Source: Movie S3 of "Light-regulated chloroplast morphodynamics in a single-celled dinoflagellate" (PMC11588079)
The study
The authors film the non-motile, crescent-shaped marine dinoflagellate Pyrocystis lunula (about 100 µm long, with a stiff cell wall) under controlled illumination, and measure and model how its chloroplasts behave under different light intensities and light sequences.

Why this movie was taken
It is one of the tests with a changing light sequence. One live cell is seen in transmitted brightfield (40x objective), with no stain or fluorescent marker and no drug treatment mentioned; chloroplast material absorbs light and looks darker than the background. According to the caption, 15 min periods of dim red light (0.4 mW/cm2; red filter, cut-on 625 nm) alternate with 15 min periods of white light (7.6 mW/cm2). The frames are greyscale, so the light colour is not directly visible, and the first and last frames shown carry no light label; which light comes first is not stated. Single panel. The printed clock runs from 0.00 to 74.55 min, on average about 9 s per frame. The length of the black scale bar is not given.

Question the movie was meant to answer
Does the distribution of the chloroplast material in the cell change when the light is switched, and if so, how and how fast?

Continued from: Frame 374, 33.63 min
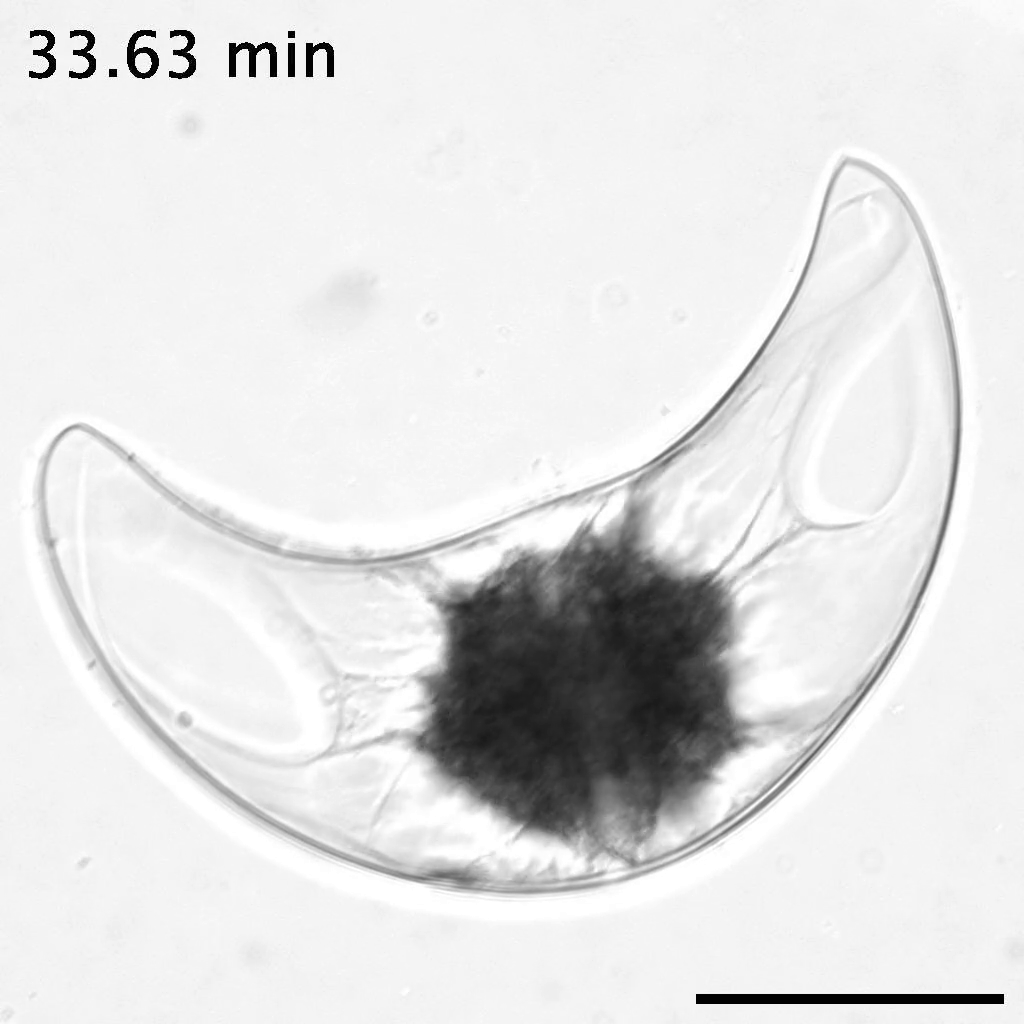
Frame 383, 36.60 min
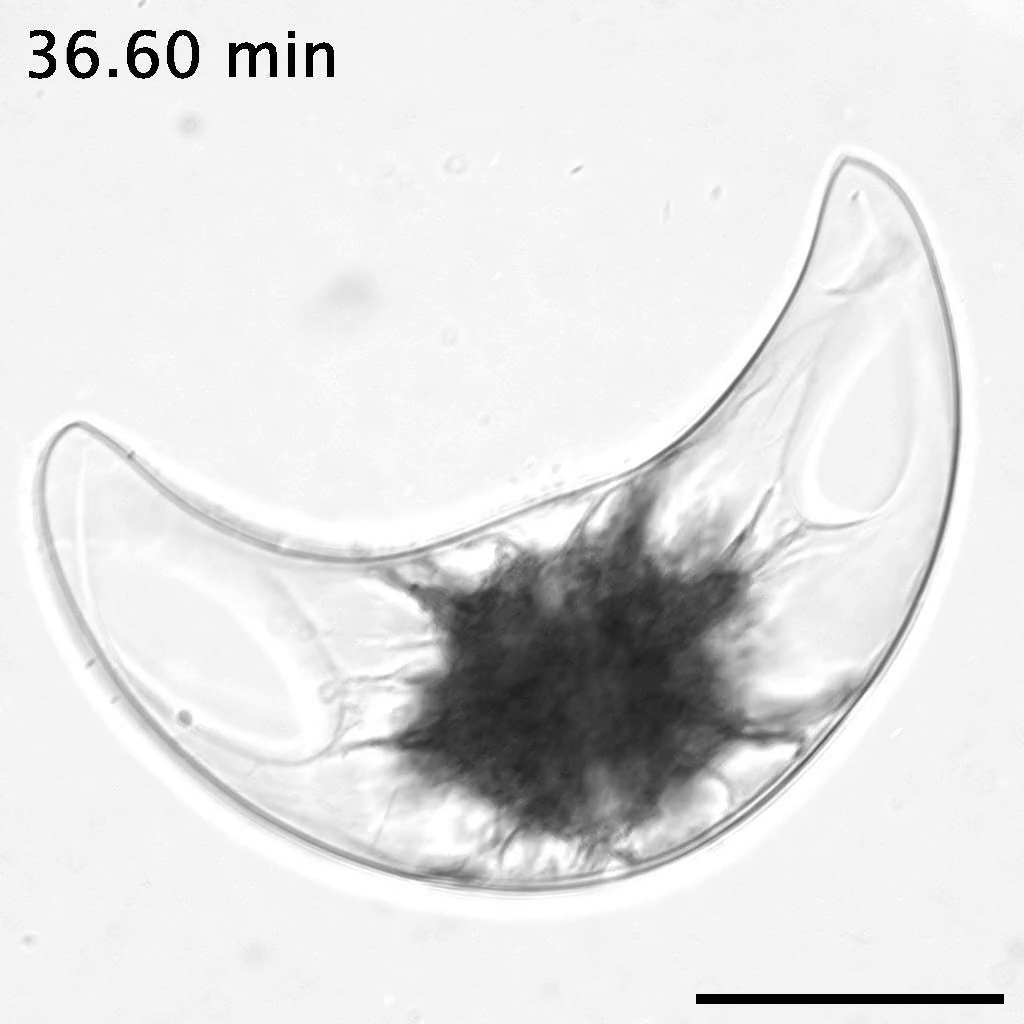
The cell is still sending its chloroplasts outward, and they leave along discrete routes rather than as a uniformly swelling ball. The arms toward both horns lengthen and darken, while the flank facing the narrower horn sinks inward between its arms, so plastids probably feed from the mass into the strands. One arm nearly reaches the convex wall along an existing tether. On the strand toward the clear space of the narrower horn, a dark segment appears ahead of the main arm, which favours small groups of plastids travelling along tracks over simple elastic relaxation of the mass.

The arms advance at roughly 0.02–0.03 µm per second if the cell is about 100 µm long, still far slower than the early gathering. The centre keeps paling, consistent with unstacking, and late in the interval a faint mottled haze spreads beside the mass, probably plastids entering thin cytoplasmic layers. More than six minutes after the switch, the horns remain almost pigment-free, although fine membranes or strands near the narrower tip rearrange.

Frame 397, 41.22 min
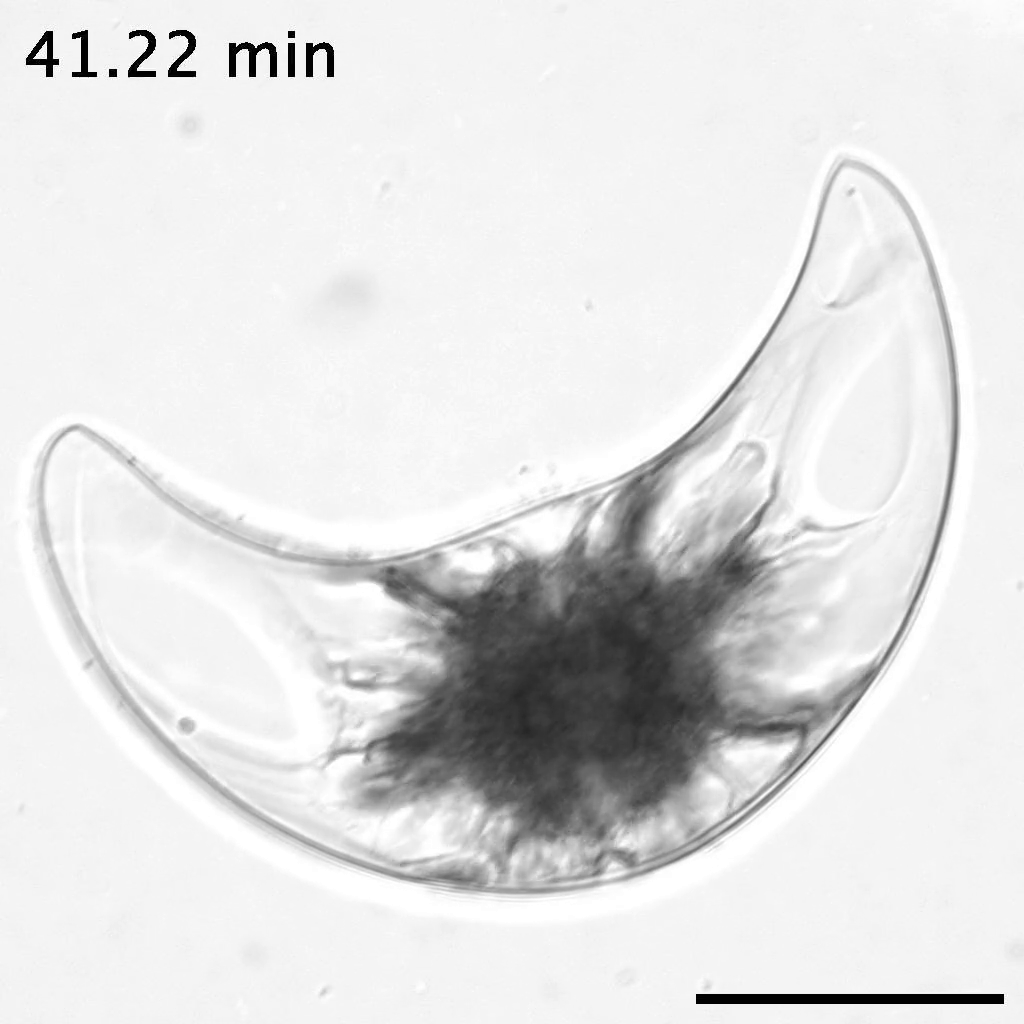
The cell keeps exporting chloroplasts along its tethers, and the main arms now connect the mass to the wall. On the concave side, the arm nearest the narrower horn thickens until pigment reaches the wall, while the one toward the broader horn fills to its attachment point as two dark edges around a paler core, perhaps plastids travelling on the surface of a strand. The arm to the convex wall darkens too.

Toward the broader horn, the lower arm broadens into a frayed lobe, advancing at about 0.02 µm per second if the cell is about 100 µm long, so export has not clearly accelerated. The haze beside the narrower horn grows, and the mass's margins loosen around a still dense core, which suggests unpacking from the outside inward. A pale, finger-shaped outline also appears between two arms there, probably a vacuole or membrane-bound lobe. After more than eleven minutes the horns remain nearly pigment-free, whereas gathering was almost complete by this time.

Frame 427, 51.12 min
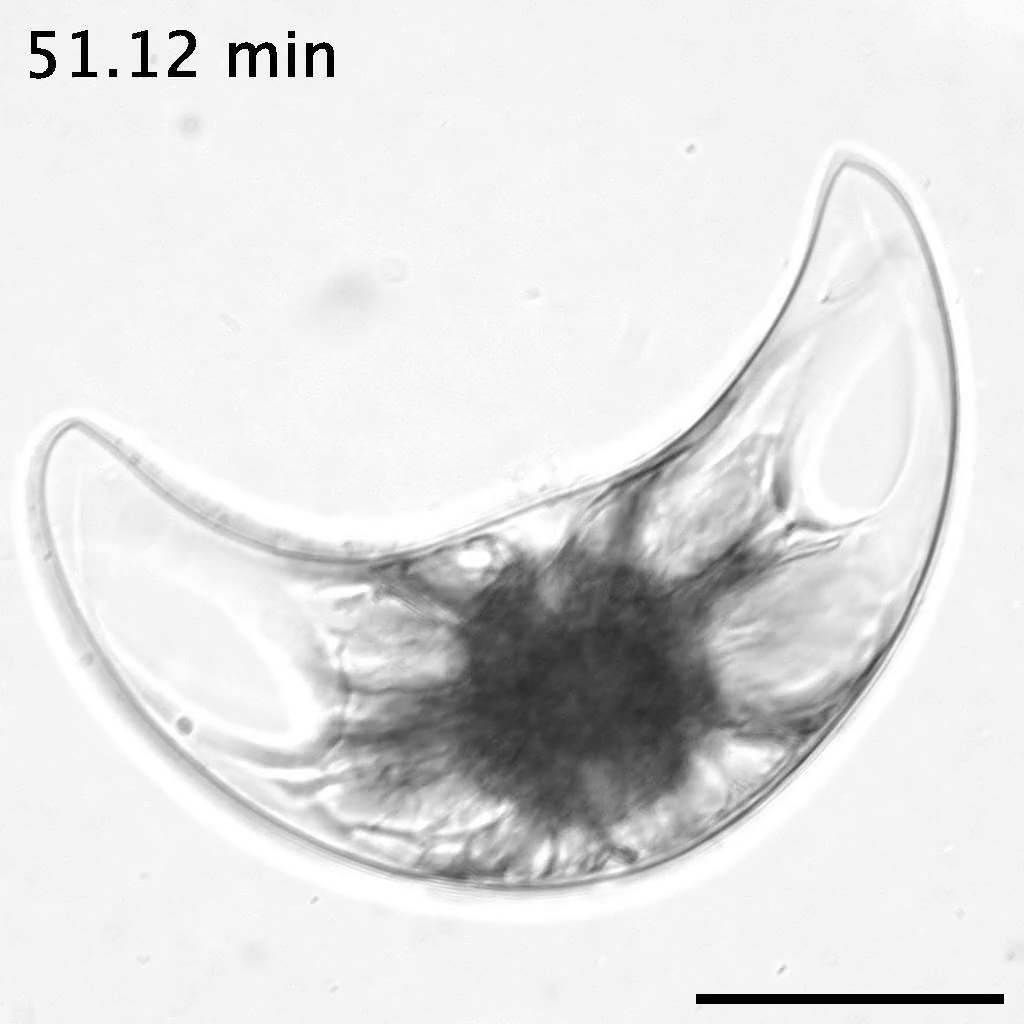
The cell keeps spreading its chloroplasts for the whole interval, even though 15 min of dim red light would have ended at 45 min. No "Light" label, abrupt darkening or inward movement marks a switch, so I would correct my assumption of strict 15 min alternation: this low-light period apparently runs past 21 min.

Export is now becoming distribution. The thick lobe toward the broader horn thins into a wide fan of paler strands reaching the edge of the clear space, while pigment creeps along the concave wall toward the narrower horn and fans out where the convex arm meets the wall. Between these routes, compartments widen into mottled, rounded fields that push the strands apart, probably vacuolar lobes coated with thin plastid-bearing cytoplasm. The mass correspondingly loses its frayed margins and shrinks, but keeps a dense core. The arrangement increasingly resembles the starting network, exposing more pigment, yet the outer horns remain nearly empty, so recovery is still incomplete.

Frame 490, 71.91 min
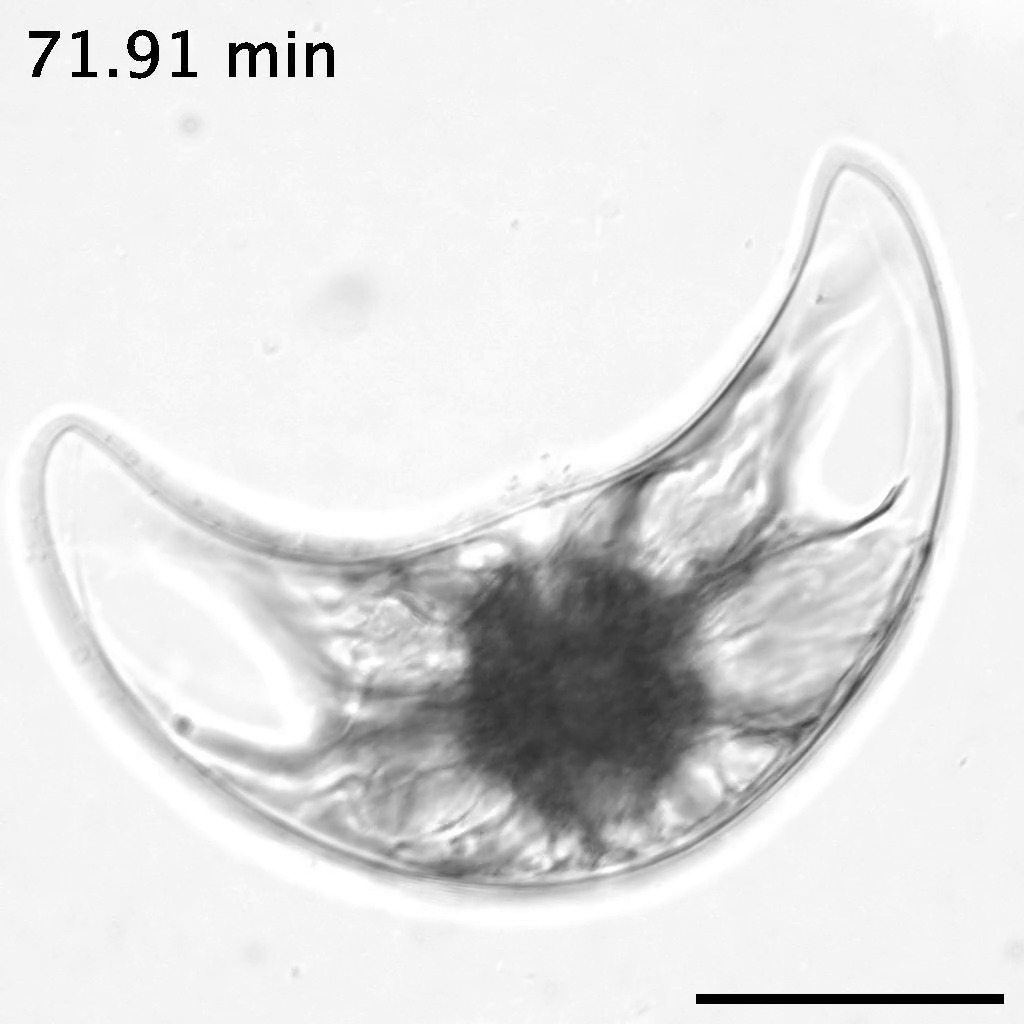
The cell continues to spread its chloroplasts, but export has slowed, and material is now mostly being thinned out along the periphery. With no "Light" label or inward sweep, this low-light phase appears to exceed 40 min. The layer on the convex wall reaches further toward the narrower horn, as does pigment on the concave wall. These fronts average only roughly 0.005–0.01 µm per second if the cell is about 100 µm long, below the earlier arm speed.

Grey bands strengthen beside both clear spaces, so the middle of each horn regains pigment, probably as plastid-bearing cytoplasm returns to their surfaces. The thick arms toward the broader horn fade and its compartments become more mottled, consistent with plastids dispersing from the strands. By about 65 min the strand skirting the narrower horn's clear space is dark and sharp, perhaps from plastids in file, though focus could contribute.

The mass trims its edges by about a tenth of its area, and still holds roughly half of the cell's absorbance. Its convex-side pale patch stays in place with a less sharp border, so whatever limits packing there outlasts both gathering and spreading. Recovery remains incomplete, far slower than gathering.

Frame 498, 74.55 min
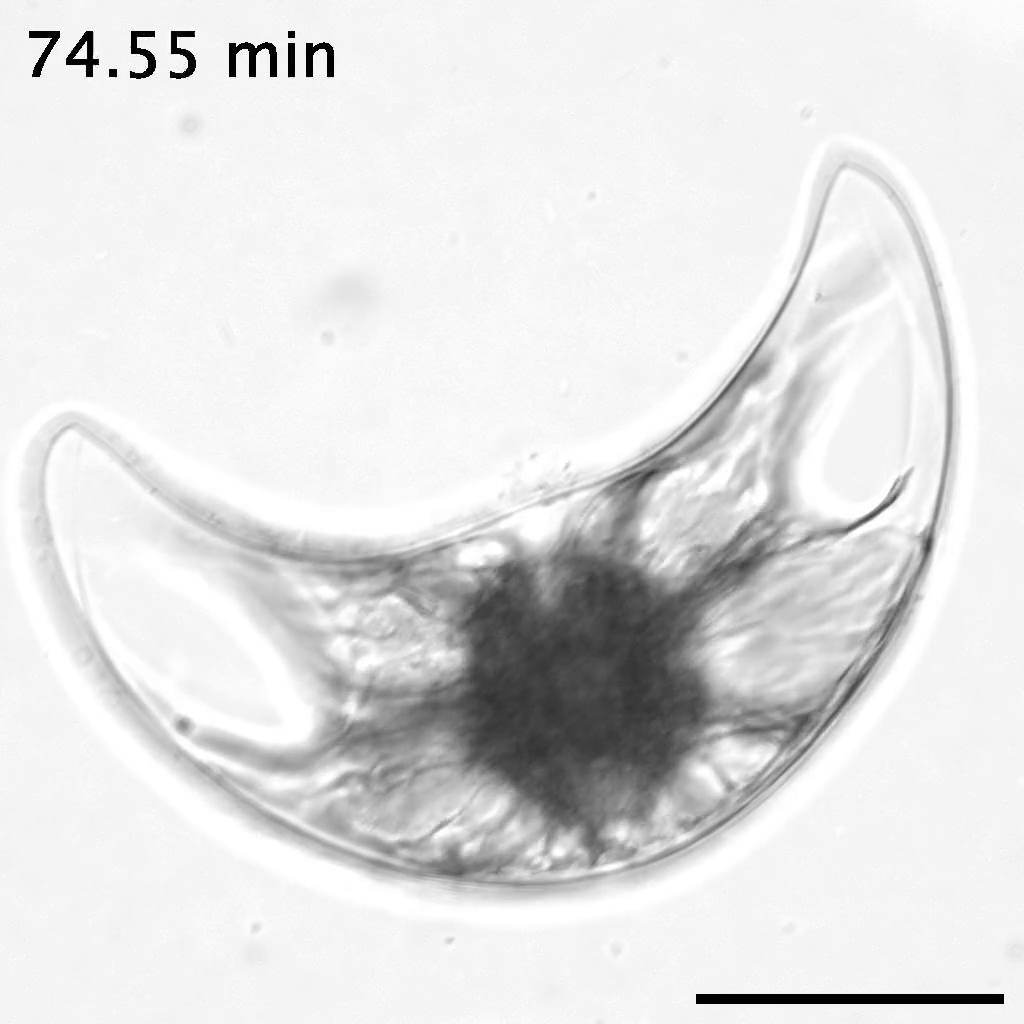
The cell ends the movie with its chloroplasts still only partly re-spread, and over these last two and a half minutes its mass keeps nearly the same outline, with a dense core and its paler convex patch. Small outward traffic probably continues: the arm toward the narrower horn darkens near the mass, the sharp strand beyond it creeps slightly along the clear space, and pigment thickens on the neighbouring convex wall. Pale membranes or strands near that tip also rearrange.

About 44 minutes after white light ended, the cell has not regained its starting network. The mass still covers roughly 30% more area than in the first red period, the middle of each horn has recovered only a little over half of its pigment, and the tips remain almost empty, although gathering took only eight to nine minutes. This asymmetry would favour rapid protection from strong light over quick recovery of light capture. With no second white period visible, repeatability remains untested here.

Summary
Pyrocystis lunula cannot swim, so it regulates light capture by moving chloroplasts between a central mass and a peripheral network of strands and thin layers. From 0 to 15 min, presumably in dim red light, this partly spread arrangement held nearly steady, apart from a slow outward creep toward the narrower tip that stopped after about 10 min. White light apparently began at 15.00 min. After about half a minute, pigment withdrew from the horn tips, then along strands and walls, initially at about 0.1–0.3 µm per second if the cell is about 100 µm long. By 20.56 min it formed a compact block, and by about 23–24 min a nearly plateaued ball, which should increase self-shading. Pale threads and clear spaces stayed behind, so a cytoplasmic framework persisted.

After the label disappeared at 30.00 min, the ball's centre began to pale within 20–40 seconds; its outline followed after about 1.5 min, and arms then advanced roughly ten times more slowly than the inward sweep. By 74.55 min the mass still covered about 30% more area than at the start, and the outer network was incomplete. Cytoskeletal transport or contraction probably drives the movement, but is not shown.

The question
Yes: the distribution changes in opposite directions after each visible switch. The 0.00 min frame gives the baseline; 16.49 min shows early withdrawal and 20.56 min strong gathering, near complete within eight to nine minutes. The outer part of the cell loses half of its share of the pigment in about 2 min, and after 30 min takes about 18 min to regain half of what it recovers by the end. The 33.63 min frame shows early outward arms, and 74.55 min shows substantial but incomplete re-spreading after about 44 min. Movement continued at constant illumination, so absorbance jumps at the switches do not explain it. The movie answers clearly for one cycle in one cell, but only partly for alternation: assigning unlabelled periods to red is an inference, though another movie of the study uses the same label for white light; the last period exceeds the captioned 15 min, and no second white period appears, so repeatability and adaptation remain untested.

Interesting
1. Gathering starts at the outer ends of every route, horn tips and both walls, within about a minute of the switch; the convex layer beneath the mass empties last. Strands draw in as coherent bundles, and in the study's chlorophyll-fluorescence movies of other cells the pigment forms a connected network that retracts as a whole, so contraction of a network could work alongside plastid transport. The order is clear, the mechanism uncertain. Tracking the pigment while inhibiting actin, myosin or microtubules, or cutting strands by laser, would separate them.

2. Re-spreading plastids leave along persisting strands, and a dark segment appeared ahead of an arm at about 36 min. Both directions start promptly but run at very different speeds, so gathering and spreading may share tracks but use different motors or regulation. Track reuse is moderately certain, motor differences speculative. Cytoskeletal labelling with plastid tracking through both phases would test this.

3. A paler region on the mass's convex side, and another near the concave side, persist from the first frame to the last and do not fill in while the mass around them deepens. Nucleus or another organelle could exclude plastids, although locally thinner packing is possible. Confidence is low to moderate; a live DNA stain with three-dimensional chlorophyll imaging would decide.

